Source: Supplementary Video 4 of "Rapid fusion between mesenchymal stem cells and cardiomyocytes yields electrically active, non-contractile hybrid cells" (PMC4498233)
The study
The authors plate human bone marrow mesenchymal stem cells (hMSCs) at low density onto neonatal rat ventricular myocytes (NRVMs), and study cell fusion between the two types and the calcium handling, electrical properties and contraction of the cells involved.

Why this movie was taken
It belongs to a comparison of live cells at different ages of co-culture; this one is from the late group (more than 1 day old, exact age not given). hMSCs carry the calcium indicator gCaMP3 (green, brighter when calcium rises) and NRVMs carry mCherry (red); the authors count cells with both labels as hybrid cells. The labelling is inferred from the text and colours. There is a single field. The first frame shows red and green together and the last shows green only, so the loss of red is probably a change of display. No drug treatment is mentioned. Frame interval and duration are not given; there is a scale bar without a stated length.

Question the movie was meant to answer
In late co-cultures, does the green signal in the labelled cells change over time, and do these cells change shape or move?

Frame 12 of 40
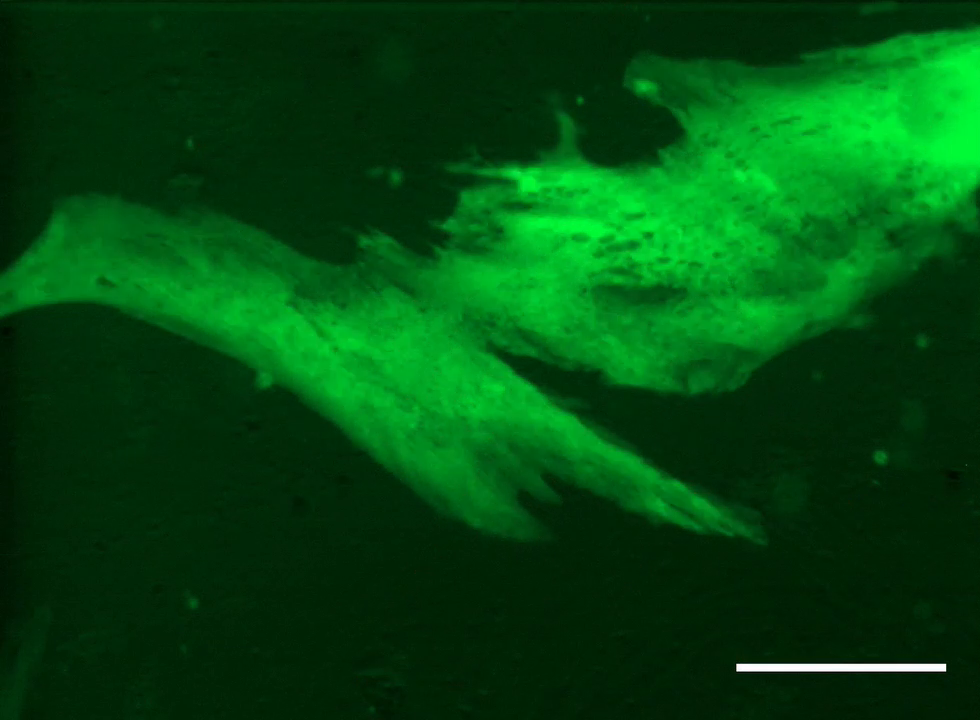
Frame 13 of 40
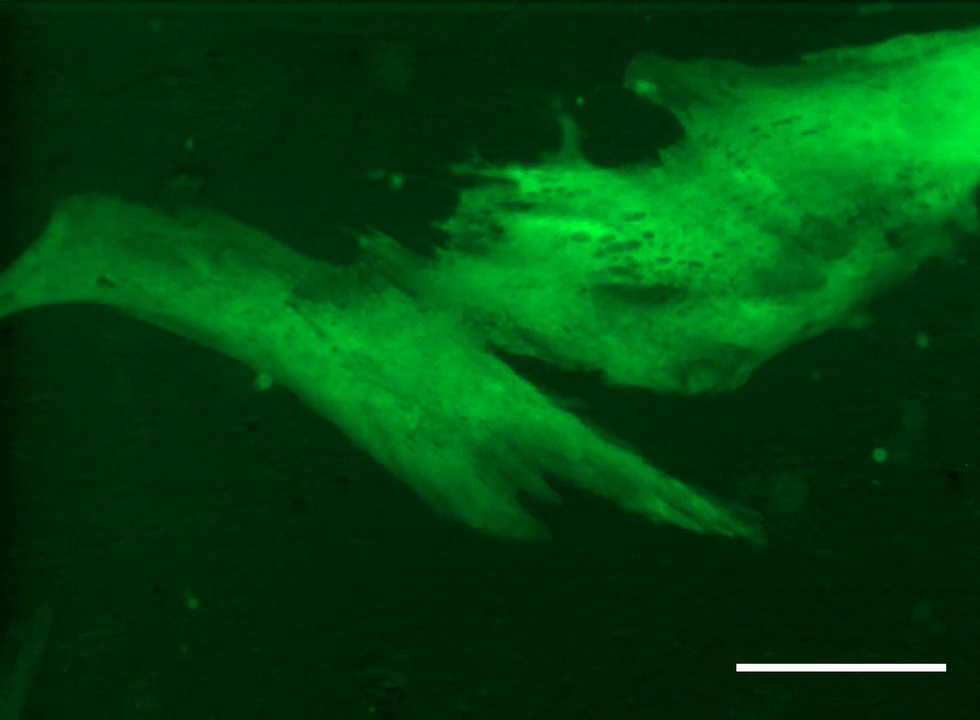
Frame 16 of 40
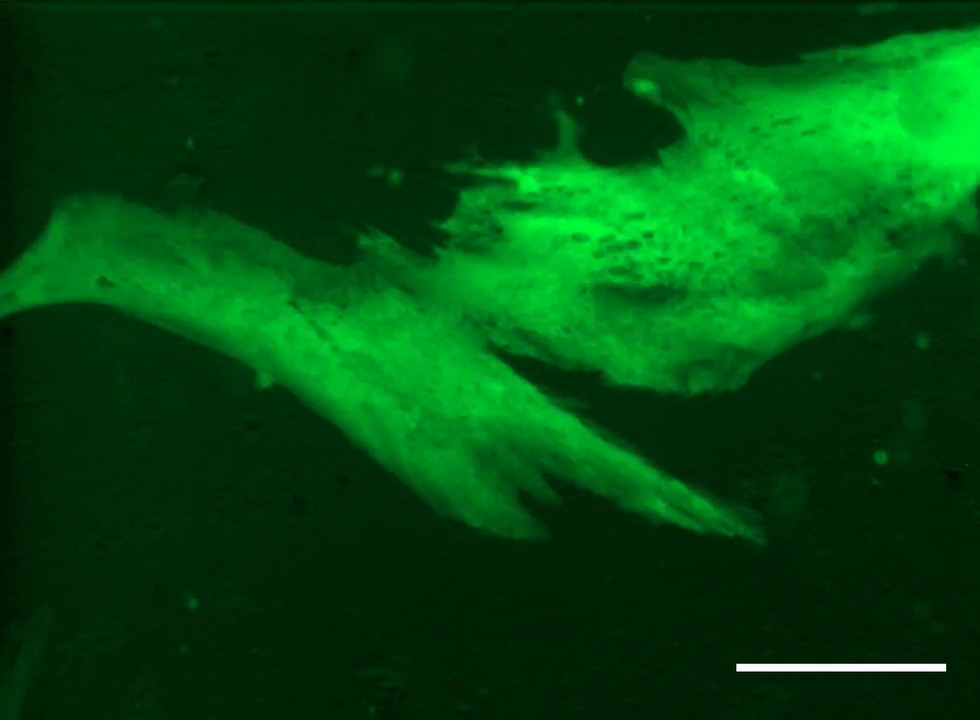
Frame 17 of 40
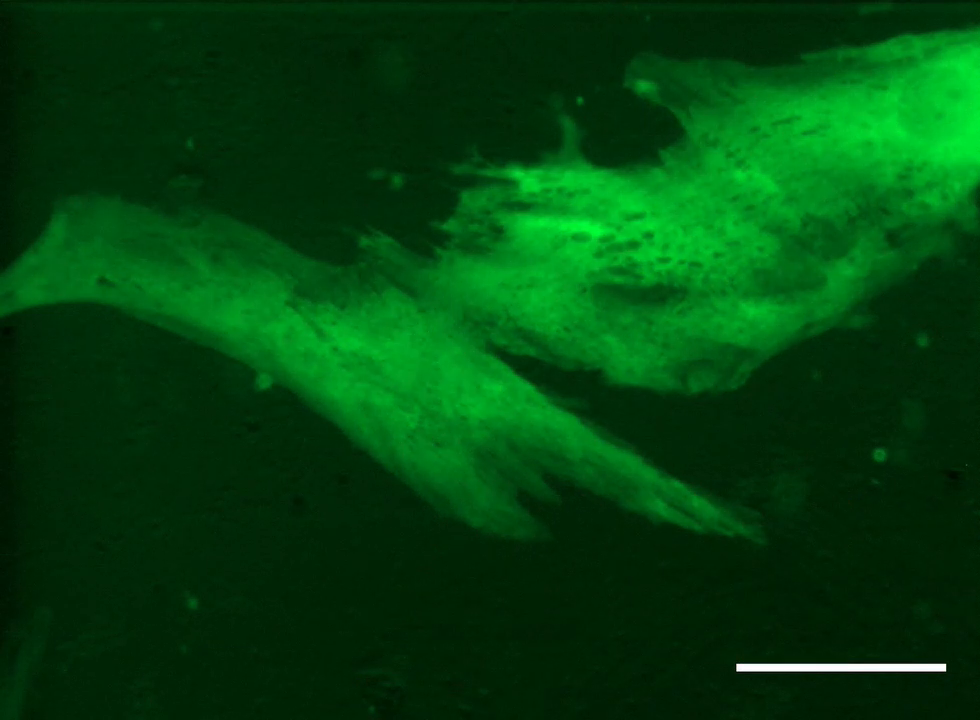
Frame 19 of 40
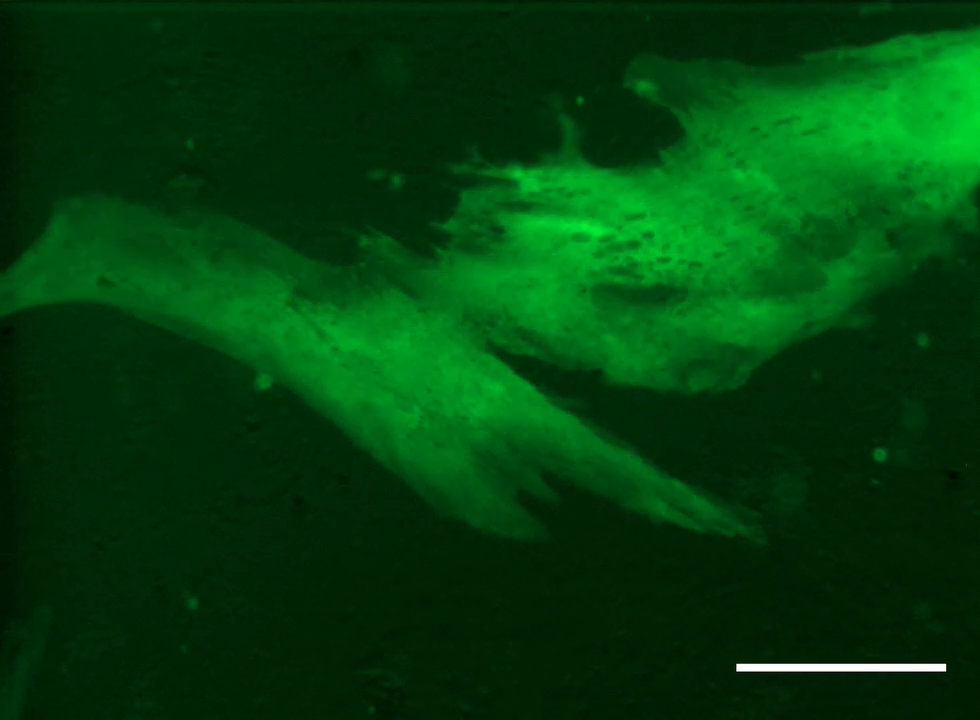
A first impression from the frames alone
GCaMP3 cells show fast, beat-locked calcium transients while their bodies do not shorten. gCaMP3 rises in both cells at frames 12, 16, 20, 24 and 28 and falls in between, while the cell-free background stays dark. Specks over neighbouring myocytes jump outward at the same high points. The organelle-like gaps and broad margins of the gCaMP3 cells hold. My notes record three more transients up to frame 39, in frames outside these sheets. Isolated mesenchymal stem cells are known to oscillate slowly and irregularly, so a regular rhythm shared with moving neighbours suggests imposed excitation. The unusual part is the dissociation: the calcium cycling follows the beat without its usual mechanical output. The cells may have calcium entry and removal but no organised sarcomeres, or the calcium may stay below a contractile threshold. True hybrid status is not shown.

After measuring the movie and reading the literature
Hybrid cells flash calcium with little contraction
Two stem cell-derived cells flash calcium at each beat of the heart cells around them without shortening as a whole, which the authors themselves state in the movie's legend, though one small patch of one cell is squeezed at every beat.

The first reader saw two green cells brighten with each beat while their bodies stayed still, beside neighbours moving in step. This is largely correct and is the authors' own stated result. What the movie cannot show should come first: there is no force, no staining of these cells and no test of coupling, so it cannot prove that they do not contract actively.

Calcium. Green rises in both cells at 8 of 8 events, about 30% above trough, over a flat background. The first ten frames are a still two-colour picture.

Motion. Three tracked points over neighbouring areas jump at the peaks, following calcium with r about 0.95; a speck on bare glass does not move. Fitted area change of the green cells is +0.47% and +0.19% at the peaks, positive at 8 of 8 events in both. Artificial 1% shrinkage is detected, and the early fused cell of Video 3 shortens by about 2% in 2 of 2 beats by the same method. Whole-cell shortening of that size is therefore absent in 2 of 2 late cells.

Three measurements go the other way. One patch of the lower cell compresses by 1.4-2.7% at 8 of 8 peaks and not in troughs. It was picked after mapping and lies at a crease where the cells appear to overlap, so passive squeezing is likely but unproven. Margins are tugged by several pixels, and one edge speck moves inward. And beating myocyte regions in Video 3 also give small or positive net strain, so lack of net shortening is weak evidence against active force.

Explanation. The paper reports that fused cells keep calcium cycling and coupling while cross-striations fall to about 1% of area by seven days, although sarcomeric proteins remain. 96.7% of hybrid and 1.3% of non-fused cells flash. The legend of this video gives seven days, calls the cell non-contracting and attributes the moving margins to passive pulling. The reader's cause, calcium handling without organised sarcomeres, is supported by that sister-culture evidence; for these two cells it is inferred.

Elsewhere. Synchronous calcium in hMSCs beside myocytes was reported earlier and credited to gap junctions (PMC3371086). Flashing appears in 4 of 4 other movies, but no second late movie exists to retest the lack of shortening.

Verdict: a real observation with local exceptions, already in the source paper. What is left here is a strain number for two cells and one doubtful patch.

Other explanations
1. Residual active contraction, patchy or masked by outward pull. For: local compression at 8 of 8 peaks, inward free edge, sarcomeric proteins still present, and net strain is a weak test. Against: striations nearly gone at 7 days; whole-body strain positive. About 0.12.
2. Calcium below threshold with sarcomeres intact. Against: Fig. 6D, S9. About 0.04. Reduced L-type current in fused cells (Fig. 5D) could contribute.
3. Unfused hMSCs driven through gap junctions. Against: non-fused cells follow voltage but rarely flash. For: PMC3371086 reports synchronous calcium in hMSCs. About 0.05.
4. Stretch-triggered calcium. Not excluded by timing at about four frames per beat; paper's recordings show voltage spikes before each flash. About 0.03.
5. Flicker, focus or drift. Flat background, still cell-free speck. <0.02.
Rivals 1-4 overlap and do not sum exactly with the main reading.

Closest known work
PMC4498233 (source, opened): same movie, claim and explanation. Left over: strain numbers and the local patch.
PMC3371086 (opened, passages): hMSCs beside neonatal rat cardiomyocytes show Ca2+ oscillations synchronous with them at 24-48 h. Same beat-locked calcium; differs in crediting gap junctions and reporting striated contractile protein after 8-16 days.
PMC4800419 (opened, passages): RNA-seq of MSC-HL-1 hybrids, reduced sarcomere genes in some; cites the source; no live calcium or motion in the passages read.
PMC3369562 (opened, passages): VSV-G directed MSC-HL-1 fusion, markers. It cites Metzele et al. 2011, whose title claims rhythmic contraction after fusion of adipose stem cells, the opposite outcome; not opened.

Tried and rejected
Duplicates, saturation, flicker: not the cause. Drift: cell-free speck still. Whole-cell inward strain: absent, synthetic control detected. Video 3 control: whole-pixel tracking was too coarse, sub-pixel tracking worked. Local strain map: one followed patch real at 8 of 8 peaks, direction about -1.5% along one axis in two preprocessings. Free-edge patch (370,265): inconsistent strain, dropped. Net strain as a test of active contraction: weakened, since beating myocyte regions also show small or positive net strain.

